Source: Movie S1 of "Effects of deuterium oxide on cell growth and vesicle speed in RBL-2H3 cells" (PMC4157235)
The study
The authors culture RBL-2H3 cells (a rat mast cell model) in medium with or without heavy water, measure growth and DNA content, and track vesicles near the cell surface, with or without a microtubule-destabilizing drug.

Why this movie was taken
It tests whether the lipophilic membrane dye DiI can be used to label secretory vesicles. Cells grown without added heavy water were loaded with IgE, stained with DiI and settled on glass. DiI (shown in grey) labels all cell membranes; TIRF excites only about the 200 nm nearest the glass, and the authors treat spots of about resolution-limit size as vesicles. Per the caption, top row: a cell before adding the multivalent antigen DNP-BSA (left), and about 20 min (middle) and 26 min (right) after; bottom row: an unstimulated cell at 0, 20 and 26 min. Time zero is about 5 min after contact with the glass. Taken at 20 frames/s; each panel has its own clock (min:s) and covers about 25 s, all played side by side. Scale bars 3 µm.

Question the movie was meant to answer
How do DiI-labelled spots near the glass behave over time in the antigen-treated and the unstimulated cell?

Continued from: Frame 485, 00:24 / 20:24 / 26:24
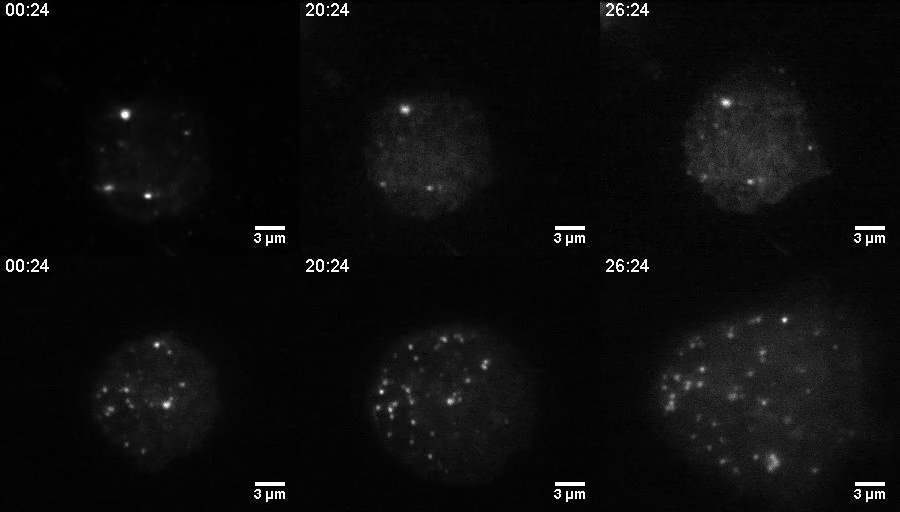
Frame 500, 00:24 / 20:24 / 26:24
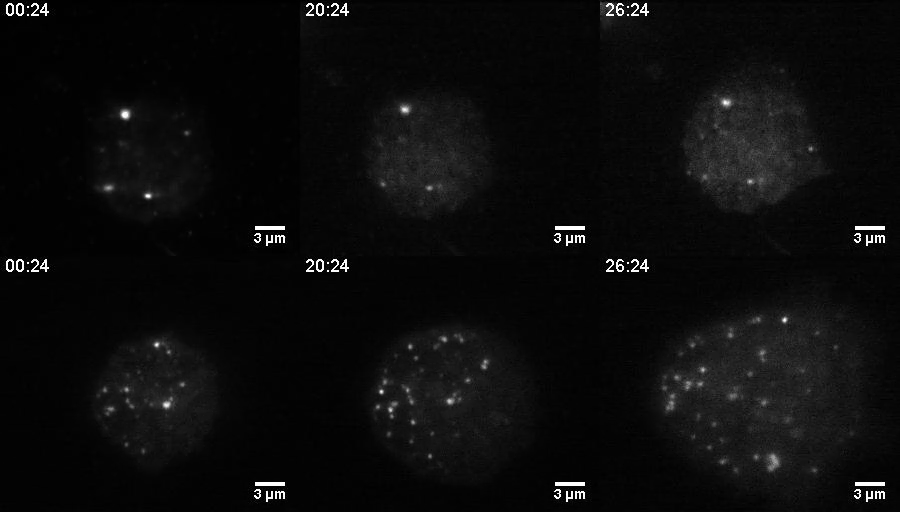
In the antigen-treated cell at 26 min, a compact DiI-labelled spot flashes up on the flank of the pointed edge opposite the mobile vesicle, close to where earlier flashes occurred. It is absent at first, appears in place, and is gone within about a third of a second; two dimmer spots light up elsewhere in the footprint in the last half second. This probably reflects vesicles briefly entering the evanescent field and leaving it, or releasing their DiI. No halo spreads into the nearby membrane, so fusion is unproven.

The mobile vesicle steps about 0.4 µm toward the point, falls partly back and remains compact. Bright spots elsewhere, in both cells, keep their places.

Across these clips, DiI reports mostly long-held spots with or without antigen, plus one confined wanderer and some 30 brief appearances across the footprint of the stimulated cell at 26 min, nearly all after 26:11. No flash of that strength occurs on blank membrane in the other five clips, including the same cell at 20 min, and almost none on the bare glass around this cell, which argues against dye particles from the medium. The behaviour therefore differs between the two cells at 26 min, but one cell per condition cannot tie it to antigen or identify these spots as secretory granules.

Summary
RBL-2H3 cells store mediators in granules. From other work, antigen crosslinks IgE-bound receptors and drives granules to fuse with the plasma membrane. DiI shows membrane compartments near the glass but does not separate granules from endosomes.

In both cells, most bright spots hold position through each 25 s clip, probably tethered or docked. The antigen cell's three brightest keep nearly the same triangle at 0, 20 and 26 min. At 26 min that cell behaves differently in two ways. One vesicle at its margin wanders through a zone about 1.5 µm across for the whole clip; its spread grows as in diffusion, about 0.25 µm² after 1 s, and levels off near 0.7 µm² after 3 s, with no lasting direction. Around it, compact spots flash on and off, most within a second, from 26:12 onward, some returning to the same site, and one arriving at 26:19 stays.

The unstimulated cell spreads from about 12 to over 20 µm between clips, with more spots near the glass. The antigen cell spreads little and gains a pointed edge.

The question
Answered for behaviour, not for identity. With or without antigen, most DiI spots stay put and jitter. Brief appearances, about 30 lasting under 1.5 s, occur at roughly a dozen sites in the antigen cell at 26 min, and only three fall before 26:11. None of that strength occurs on blank membrane in the other five clips, including the same cell at 20 min, and almost none on the surrounding glass, so stray dye particles are unlikely. Change before antigen and in the unstimulated cell is slower: one spot on the antigen cell's flank brightens steadily through its 0 min clip, and in the unstimulated cell a few spots shift, fade or arrive and stay. No flash spreads a DiI halo, and several sites relight, so movement into and out of the evanescent field explains them at least as well as release. DiI therefore labels structures that behave as vesicles, but one cell per condition and no granule marker leave their secretory identity, and any antigen effect, unproven.

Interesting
1. Flashes become frequent in the antigen cell at 26 min but not at 20 min. Openings in cortical actin, which precede granule secretion in activated RBL cells [PMC6405992], could let vesicles approach. The difference between clips is clear, the cause a guess. Imaging actin with a granule marker such as CD63-GFP, and a pH-sensitive lumenal marker for fusion, in many cells would test this.

2. The wandering vesicle looks like confined diffusion. Its longest moves, about 1.5 µm in 1.5 s, are near the upper end of what such diffusion gives, so occasional motor pulls are not excluded. It tends to be brighter when still, as if held closer to the glass. Tracking many vesicles with labelled microtubules, with nocodazole or latrunculin, would separate these.

3. The antigen cell's three brightest spots keep their spacing to within about 0.8 µm from 0 to 20 min and about 0.2 µm from 20 to 26 min. They could be long-docked organelles, membrane folds or dye particles trapped under the cell. Quenching surface-accessible dye would help.

4. The unstimulated cell spreads mainly toward one side, and at 20 and 26 min its spots crowd the opposite side. Vesicles may be excluded from the spreading lamella, or that membrane may lie farther from the glass. Moderate confidence, one cell. Labelling actin and microtubules, with interference reflection imaging, would help.

